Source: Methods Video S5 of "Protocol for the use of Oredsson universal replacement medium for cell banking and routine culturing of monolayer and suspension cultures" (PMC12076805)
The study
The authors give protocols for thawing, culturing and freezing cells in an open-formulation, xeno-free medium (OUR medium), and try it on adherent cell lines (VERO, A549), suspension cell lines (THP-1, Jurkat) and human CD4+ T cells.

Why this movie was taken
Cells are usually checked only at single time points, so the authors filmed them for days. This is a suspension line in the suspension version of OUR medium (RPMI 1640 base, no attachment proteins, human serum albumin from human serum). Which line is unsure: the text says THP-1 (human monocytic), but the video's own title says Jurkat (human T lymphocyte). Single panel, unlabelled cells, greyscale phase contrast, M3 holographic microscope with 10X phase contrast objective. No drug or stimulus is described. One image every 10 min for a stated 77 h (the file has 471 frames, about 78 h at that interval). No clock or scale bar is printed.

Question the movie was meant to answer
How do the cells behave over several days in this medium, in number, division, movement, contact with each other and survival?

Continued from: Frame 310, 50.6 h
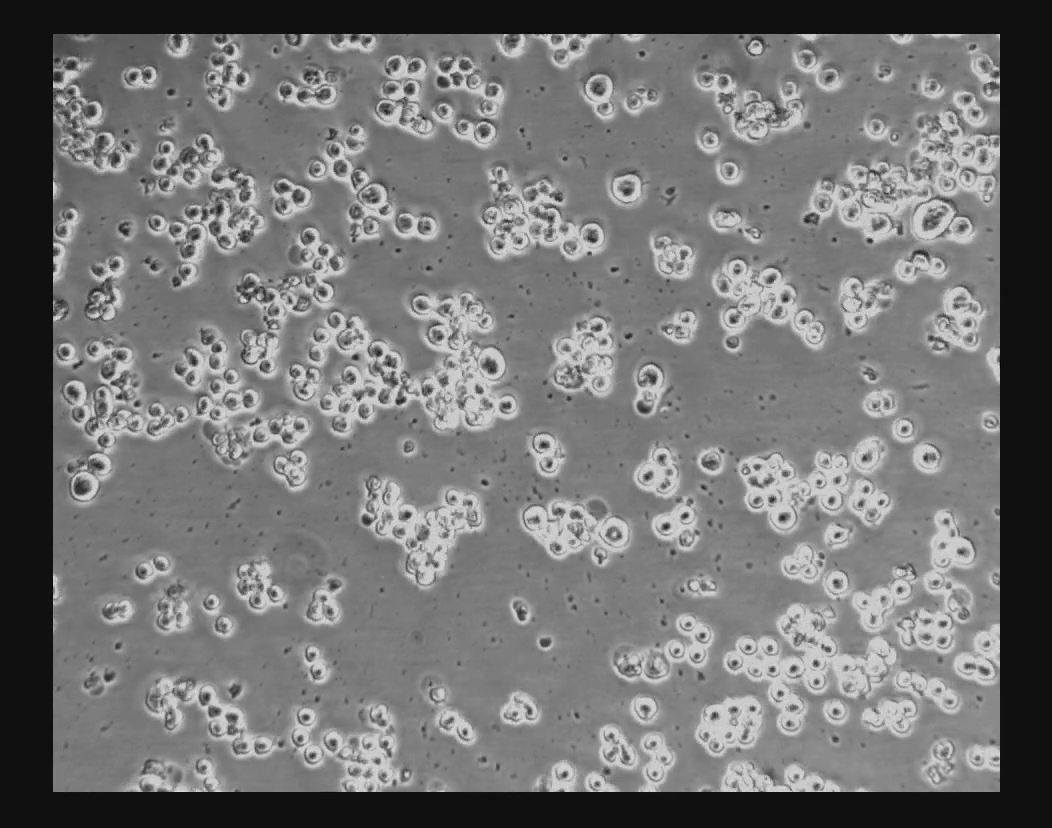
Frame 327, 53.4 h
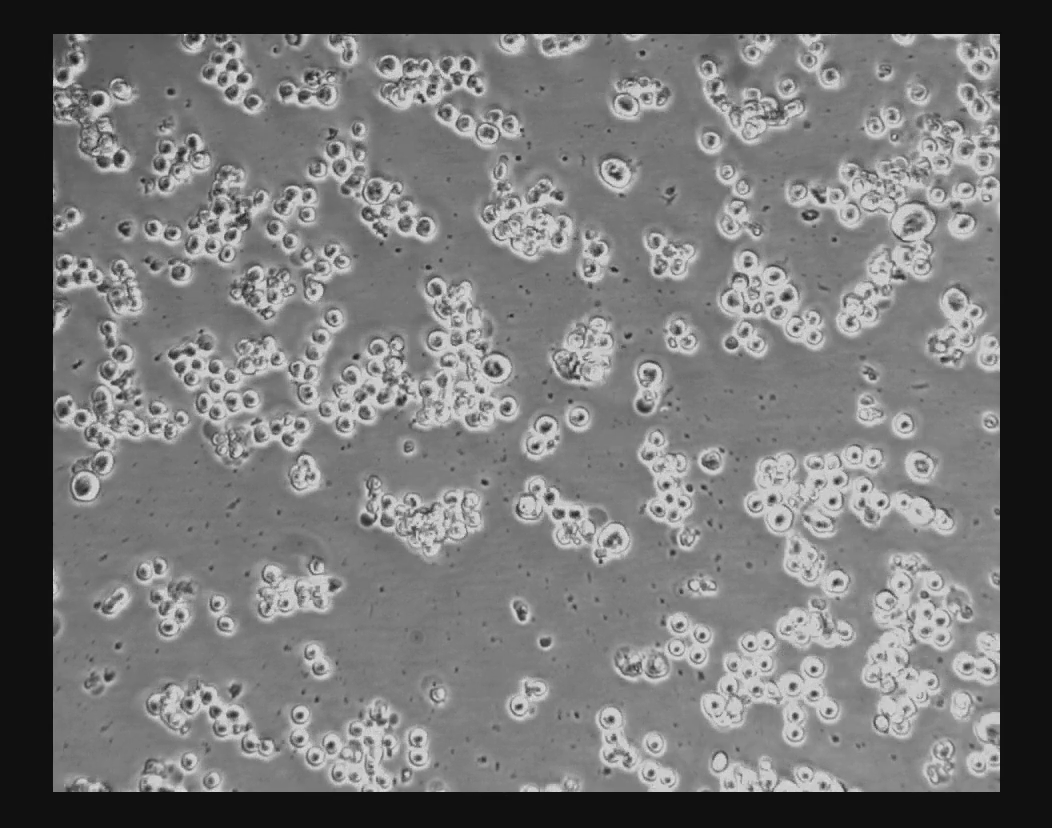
A newborn pair is failing soon after division. The two small daughters that appeared right of centre at 50.6 h break up from about 52.3 h into dark beads and lobes, while their undivided aunt beside them stays round and smooth. Beading this abrupt suggests apoptosis, perhaps after a faulty mitosis, though no death marker tests that.

The other cells are swapping members between aggregates over about an hour. At lower right, the compact clump that had separated opens by 51.6 h and becomes part of the neighbouring sheet by about 52.1 h. That sheet's right-hand portion breaks away as a dense clump by 52.4 h and then joins the aggregate beside it. Right of centre, two small groups meet by 51.6 h and stay linked as a column. A single cell also detaches from the central granular clump and moves steadily away. These different directions argue against one shared flow and favour weak adhesion with crawling, although local drift may help.

Division goes on: in the upper right, an isolated round cell is two cells between 51.3 and 51.4 h, and a large oval cell beside the right-of-centre sheet turns bright and irregular at 53.1 h and is probably two smaller cells by 53.4 h. The giant right-hand cell is round again, and the ballooned pair remains inert.

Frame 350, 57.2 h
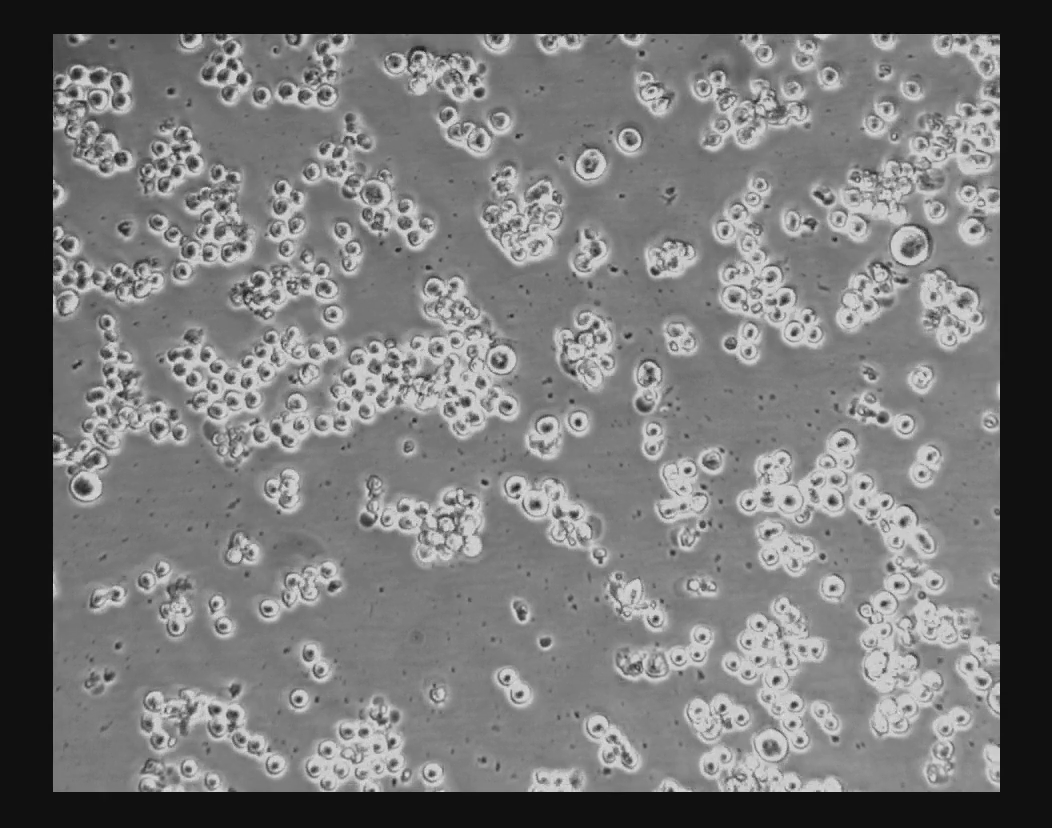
The cells are still dividing after 54 h, while their aggregates bind and release repeatedly. To the right of the centre-right sheet, a large single cell present at 54.1 h is two smaller adjoining cells by 54.4 h, still paired at 57.2 h. Mitosis is the best reading, since no partner approaches. This cell was born in the division at about 17.6 h, so its cycle lasted close to 37 h; the large oval cell that probably divided an hour earlier appears to be its sister.

One small clump beneath that sheet docks by 54.7 h, is free by 55.4 h, touches again by 56.5 h and is free at 57.2 h. This supports weak, renewable contacts, with crawling or drift supplying the encounters. Left of centre, neighbouring groups instead link into a broad band that is still continuous at 57.2 h, so larger contact zones can last for hours.

A large cell detaches from the central chain by 54.9 h, moves away while changing shape, rounds up by 56.2 h, and from 56.8 h is lobed and then jagged. Vigorous cortical remodelling followed by death is possible, but not established. The daughters that broke up are now only a fixed group of dark beads. The giant right-hand cell bulges into lobes at 54.2, 54.7 and 55.2 h and rounds up again without splitting; the ballooned pair remains unchanged.

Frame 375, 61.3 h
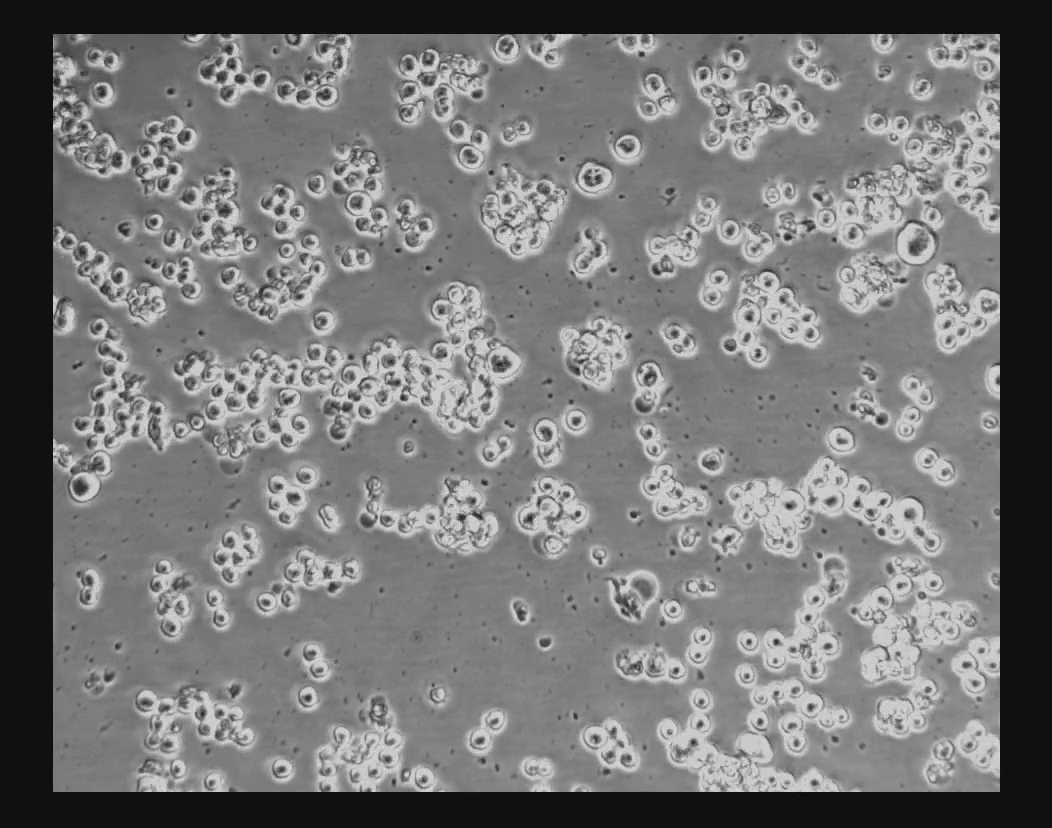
One cell is now dying by ballooning while the culture around it keeps dividing. The jagged cell below the central chain stays spiky and collapsed until 59.3 h. By 60.0 h a smooth, rounded bubble has emerged from one side, and at 61.3 h it remains as a pale dome with the dark, granular remains pressed against it. This strengthens my earlier guess of death. Probably the membrane became leaky and lifted off a failing cortex as water entered, as in late apoptosis turning lytic, though no dye tests this. The older ballooned pair may have formed the same way. To the right, a formerly round single cell goes the same way: it is ragged from 58.3 h, and a pale dome stands over granular remains by 60.0 h.

Two divisions are clear. Near the central clusters, a round cell turns irregular at 58.3 h and by 59.1 h is two daughters with a small dark fragment between them. Right of centre, the still-single sister from the division at about 12.3 h splits at 60.6-60.9 h. Her cycle was about 48 h against 38 h for her sister, so cell-cycle length varies widely even between sisters here.

Adhesion continues to gather cells: the central chain compacts into a rosette, and the repeatedly docking clump beneath the centre-right sheet is joined to it from about 60.6 h. The giant cell remains undivided.

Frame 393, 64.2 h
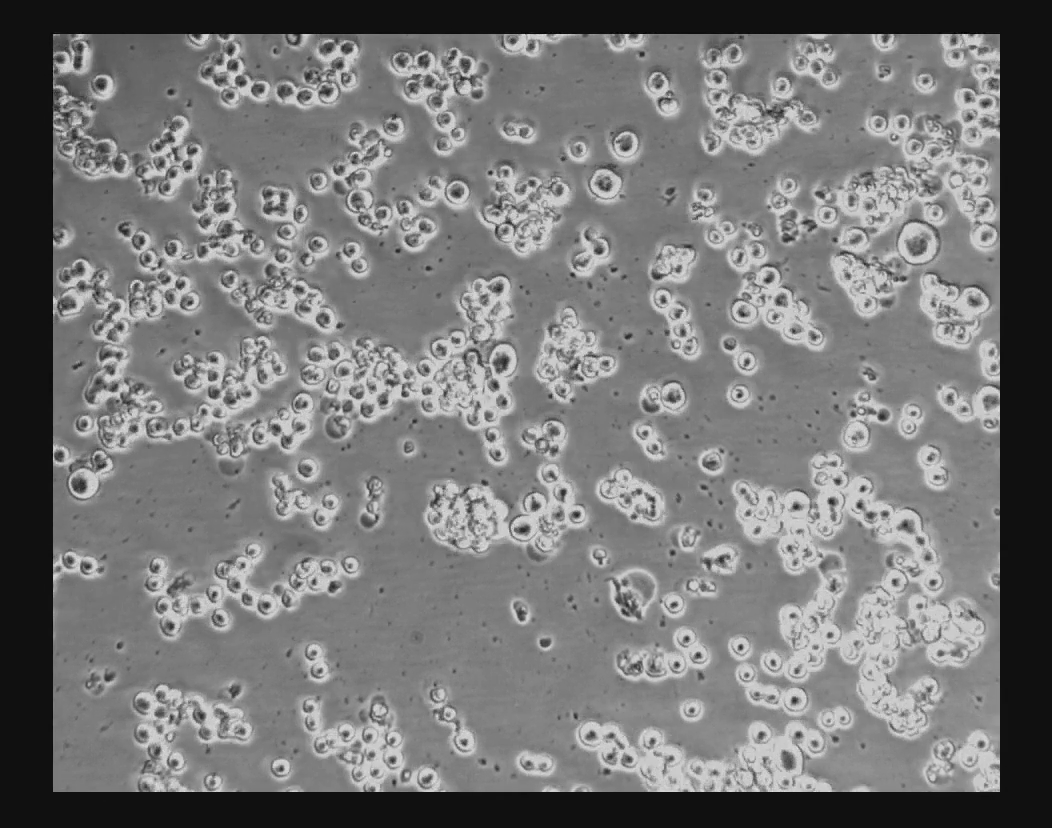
The cells keep remodelling their aggregates through contacts that form, tighten and fail. Right of centre, two pairs meet within about 30 min, pack into a compact group, then string out into a chain by 63.7 h, as expected if members slide or crawl while still attached. The rosette below the central chain loses its tail by 63.2 h. Its tail cells were probably gathered in, leaving a dark remnant, and the rosette touches its right-hand neighbour by 64.2 h. A column nearby breaks by 64.2 h into a pair and a compact clump.

The broad left-hand band now has a gap, although a lower row still links parts of it, so large contact zones last hours but are not permanent.

The dying cell's dome persists but is now nearly as clear as the medium, with granular remains at its edge. This fits a leaky membrane whose soluble contents have escaped. I see no unambiguous division; crowding hides lineages. The giant cell remains single.

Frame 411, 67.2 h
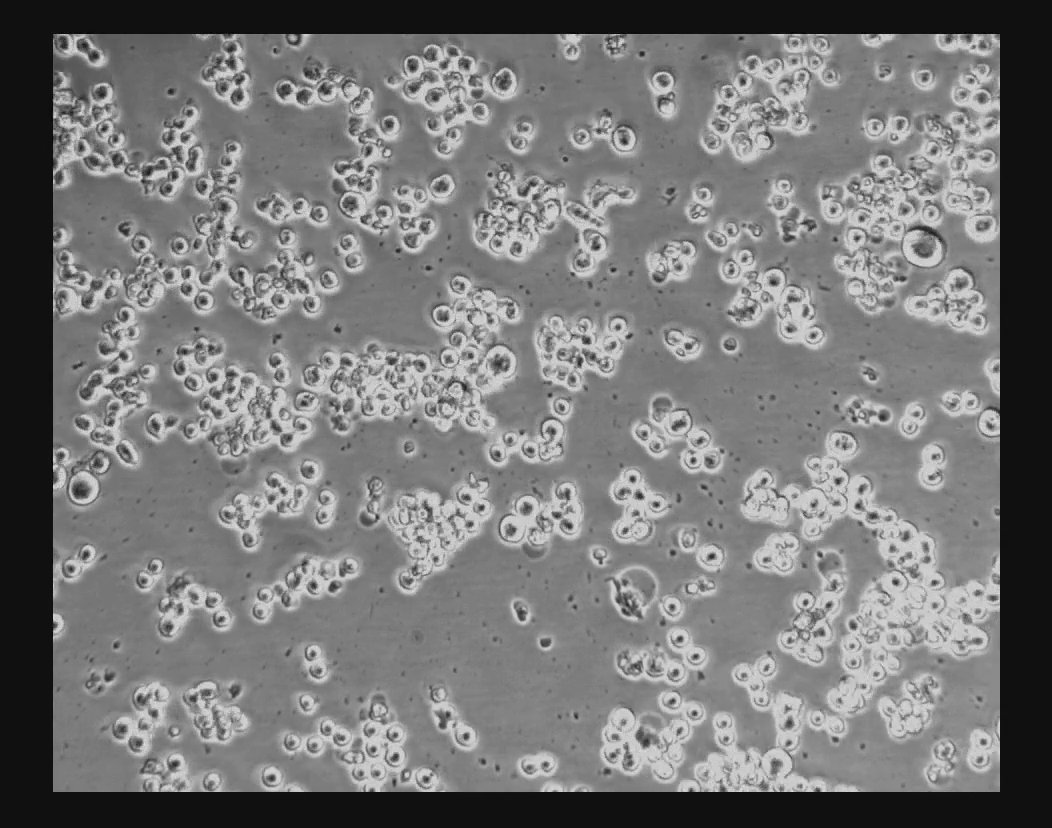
The aggregates are loosening as readily as they form, so even tight packing is a passing state. The compact rosette below the central chain has lost touch with its right-hand neighbour by 64.7 h and opens into an irregular fan by 67.2 h. At lower right, a hooked extension separates from the large mass by 64.7 h as a clump, approaches it again around 66 h, and is free at the end. The sheet above sheds two compact clumps between 66.7 and 67.2 h. Weak adhesions strained by crawling, neighbour exchange or local drift probably explain this.

Encounters rebuild groups: three separate cells right of centre converge into a trio by 65.7 h, then join neighbours by 67.2 h.

Above centre, a large round cell puts out a small bulge at 66.4-66.7 h and at 66.8 h is pinched into two lobes, each with a dark centre, as in cleavage. Ten minutes later it is drawn out into several irregular lobes, and at 67.2 h it is still irregular. Division that goes wrong is a likely reading, but spreading or early collapse remain possible. The giant right-hand cell stays single, and the dying cell's clear dome persists, as expected of an inert ghost.

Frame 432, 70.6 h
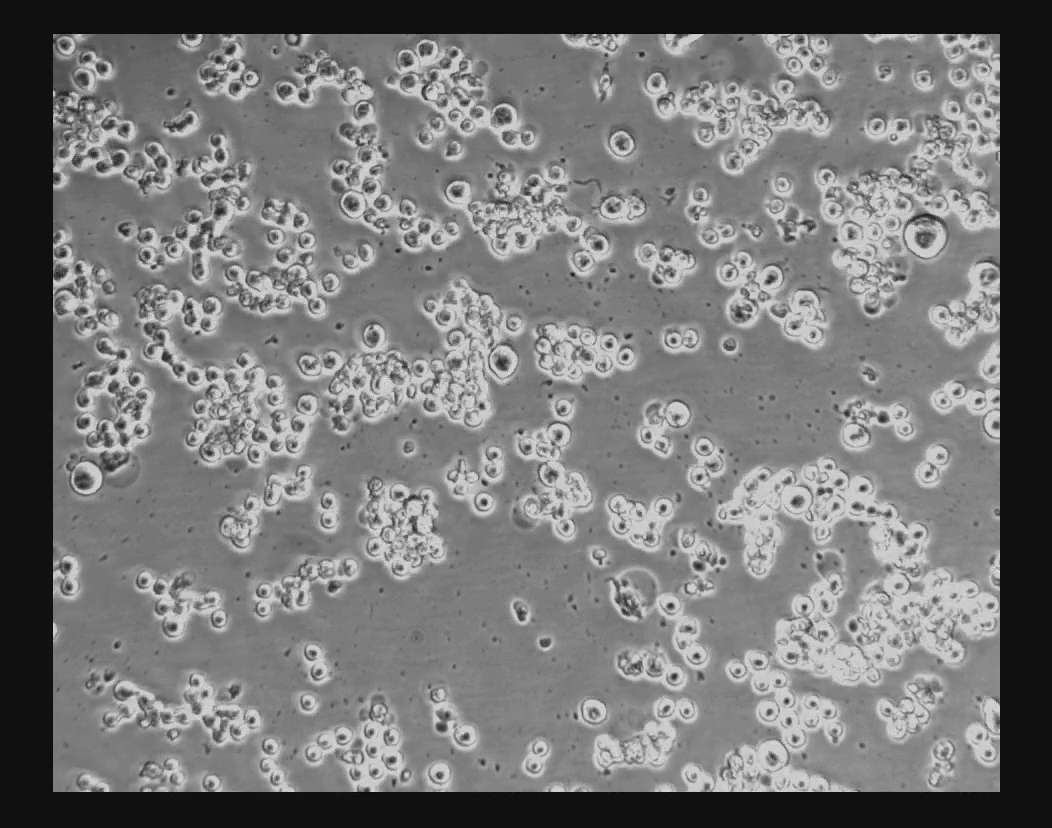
Another cell is dying by ballooning, while its living neighbours keep regrouping. Beside the large round cell at the left edge, a cell that was still bright-edged at 67.3 h darkens at 67.5 h, and from 67.7 h a pale dome rises off its granular remains and widens over the next two to three hours. It resembles the earlier ghost, so lytic loss of volume control recurs in scattered cells. The large neighbour stays intact, which argues against a sweeping local insult.

The irregular, drawn-out cell above centre joins the adjacent cluster by 67.8 h. At 69.0 h two bodies emerge there side by side: one round and smooth, the other smaller, with ragged blebs that it keeps to 70.6 h. If these are the products of the cleavage attempted at 66.8 h, one half is probably failing, though crowding hides identities.

The central aggregates bridge around 68.3 h and part by 68.8 h. The fan below touches its neighbour, rounds into a compact clump by 69.5 h, then loosens slightly. To its right, two small groups join by 69.5 h and stay linked. Weak adhesion with crawling or drift still fits. I see no clear division, and the giant cell remains single.

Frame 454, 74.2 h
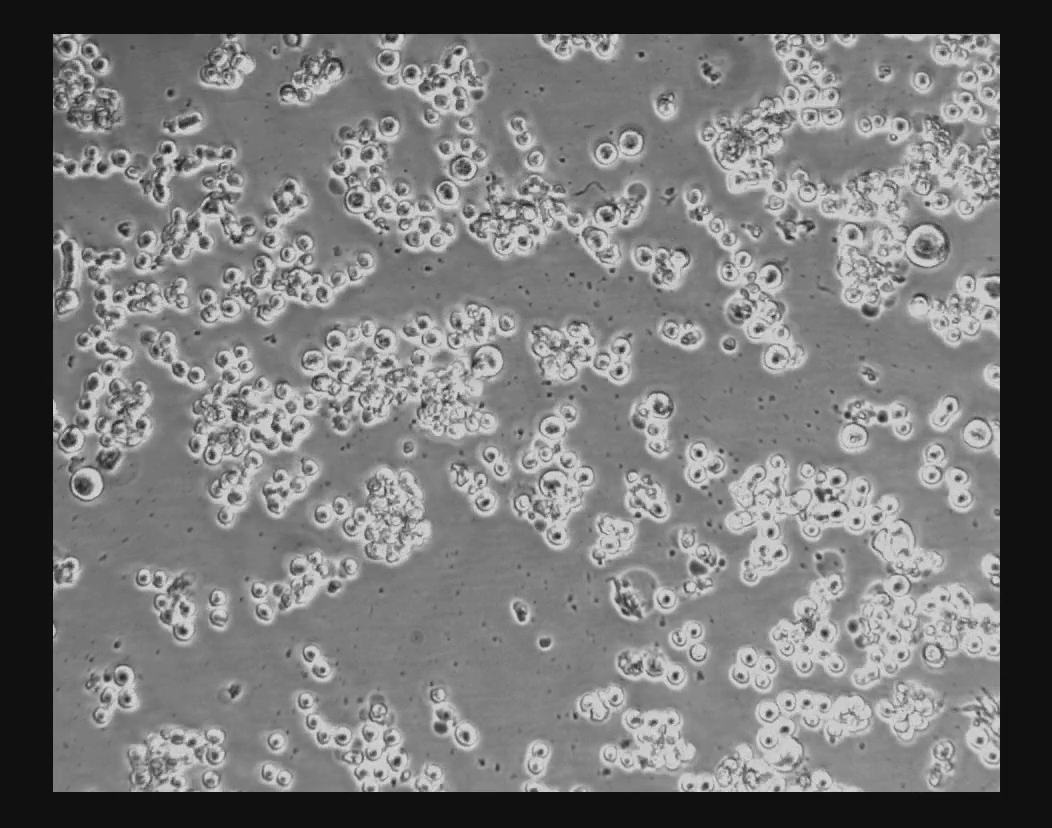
The cells are still exchanging partners, and scattered ones keep failing. Near the right edge, a four-cell group splits and two of its cells apparently join the pair below, making a foursome by 73.6 h: recruitment, not division. The upper-right clusters link into a long arch by about 73 h, while the large lower-right mass opens into separate clumps by 74.2 h. Joining and splitting at the same time fits weak contacts strained locally by crawling or drift.

Deaths take two shapes. In the upper centre, the ragged, blebbed cell beside a round neighbour puts out a pale dome between 71.3 and 71.9 h, so surface blebbing here is followed by ballooning, as if apoptosis had turned lytic. At the lower right edge a lobed cell becomes a spray of rigid-looking spikes by about 72.6 h, much like the jagged cell seen earlier, and these persist. A large bright cell within the arch is a dark granular body by 72.4-72.7 h and stays so, probably another collapse. The left-edge dome has faded almost to the clearness of the medium, but its outline remains beside the dark remains, so such ghosts last for hours.

I see no unambiguous division, and the giant cell remains single.

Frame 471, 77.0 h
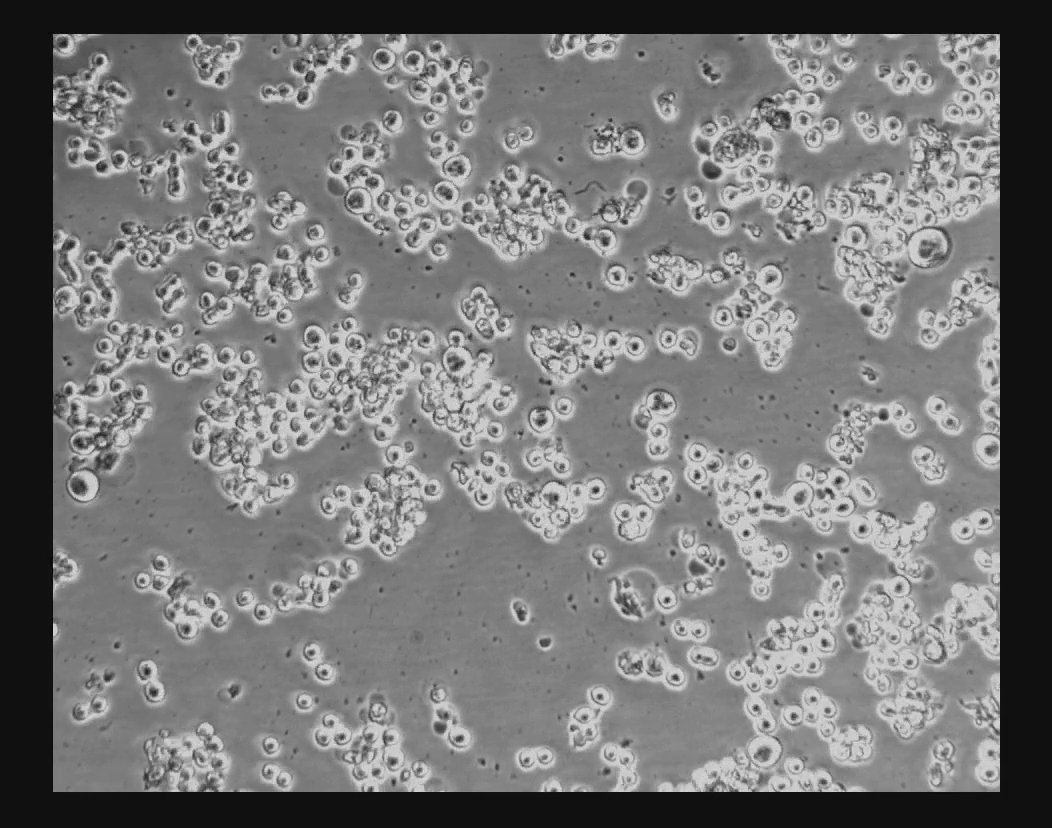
Two cells collapse into blebs within the same half hour, an abrupt form of failure that probably reflects apoptosis. The smaller of the paired round cells above the upper-central cluster, and a large single cell beneath a short chain on the right, are both still round at 76.5 h. By 77.0 h each is a granular, lobed body. Caspase-driven actomyosin contraction could pinch a cortex apart this fast, though no death marker tests that, and cells riding over the second could mimic some of its lobes. The first cell's larger partner stays round and smooth, so loss is again individual. In the upper-right arch, a dark granular mass now lies beside a smooth dome, probably another lytic death.

The living cells keep regrouping. The left-hand band and central groups join broadly by 77.0 h, and lower-right clumps link into a column from about 75.2 h. No division is clear, and the giant cell remains single. The field is nevertheless far fuller than at the start, so earlier divisions, perhaps with some drift inward, have outpaced death.

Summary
The culture is an unsynchronised suspension population that divides, crawls or drifts along the floor, and sticks together reversibly. At 0 h the cells are mostly singles and pairs, and cells with debris cover about a quarter of the floor. Divisions, in which one round cell becomes two smaller ones within about half an hour, recur from 2 h to at least 61 h. Three cells followed from birth to division took about 37, 38 and 48 h; two of them were sisters. Sisters that stay together and chance encounters both feed the clusters, which are common by 28.5 h and form broad bands and sheets by 50.6 h. Surface adhesion, perhaps through integrins, probably holds them. It must be weak or renewable, because contacts form and fail within an hour and even compact rosettes reopen (64-67 h). Meanwhile scattered cells fail. Some balloon into pale domes beside granular remains (from about 2, 60, 67.7 and 71.5 h), and others break into beads or lobes (24.7, 52.3 and 76.5-77.0 h). A giant cell nearly divides at 49 h and then fuses back into one. By 77 h about half the floor is covered, with piling, so growth has probably outpaced death, with some contribution from drift inward.

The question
The movie answers it partly. Clearly, cells in this medium survive, accumulate and keep exchanging partners for over three days. Division is well supported (2.0, 12-18, 26-27, 43, 50-54 and 58-61 h), but crowding hid later divisions, so I cannot say whether the rate slowed. The three measured cycles are far longer than the 19.7 h mean for another suspension leukaemia line, MOLM-13 (PMC6303304), but that is a different line and culture, and three cells are not a doubling time. Movement is clear; how much is active crawling is not. Pairs also roll and stand on end, which can mimic division. Death is scattered and its rate uncounted. Without a conventional-medium control the medium's own effect is unknown. Appearance does not settle THP-1 versus Jurkat.

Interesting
1. The giant cell near the right edge, already large at 18.8 h, becomes two bodies joined by a neck at 49.0-49.3 h and one round cell again by 50.0 h, then stays single to 77 h. This is probably failed cytokinesis, one route to polyploid giants. Fairly high confidence in the shape change, moderate in the cause. Test with a live DNA dye, a furrow marker and ploidy measurements.

2. Sisters can differ in timing and fate. Of two sisters born at 12.3 h, one divided at about 50.3 h and her daughters broke up within hours; the other divided at about 60.7 h. In MOLM-13, sister cycles differed by 2.3 h on average (PMC6303304). A delayed or damaged cell cycle in this lineage is a guess. Moderate confidence. Test by tracking many lineages with cell-cycle and caspase reporters.

3. Dying cells often bleb or collapse first and balloon later (57 to 60 h; 69 to 72 h). The domes fade at different rates: the early pair's are faint by 42.9 h and gone by about 61 h, the central one lasts from 60 to 77 h. Apoptosis turning into secondary necrosis is likely, as apoptotic cells that are not cleared lose membrane integrity over time (PMC10657445). Test with annexin V, a membrane-impermeant dye and caspase inhibitors.

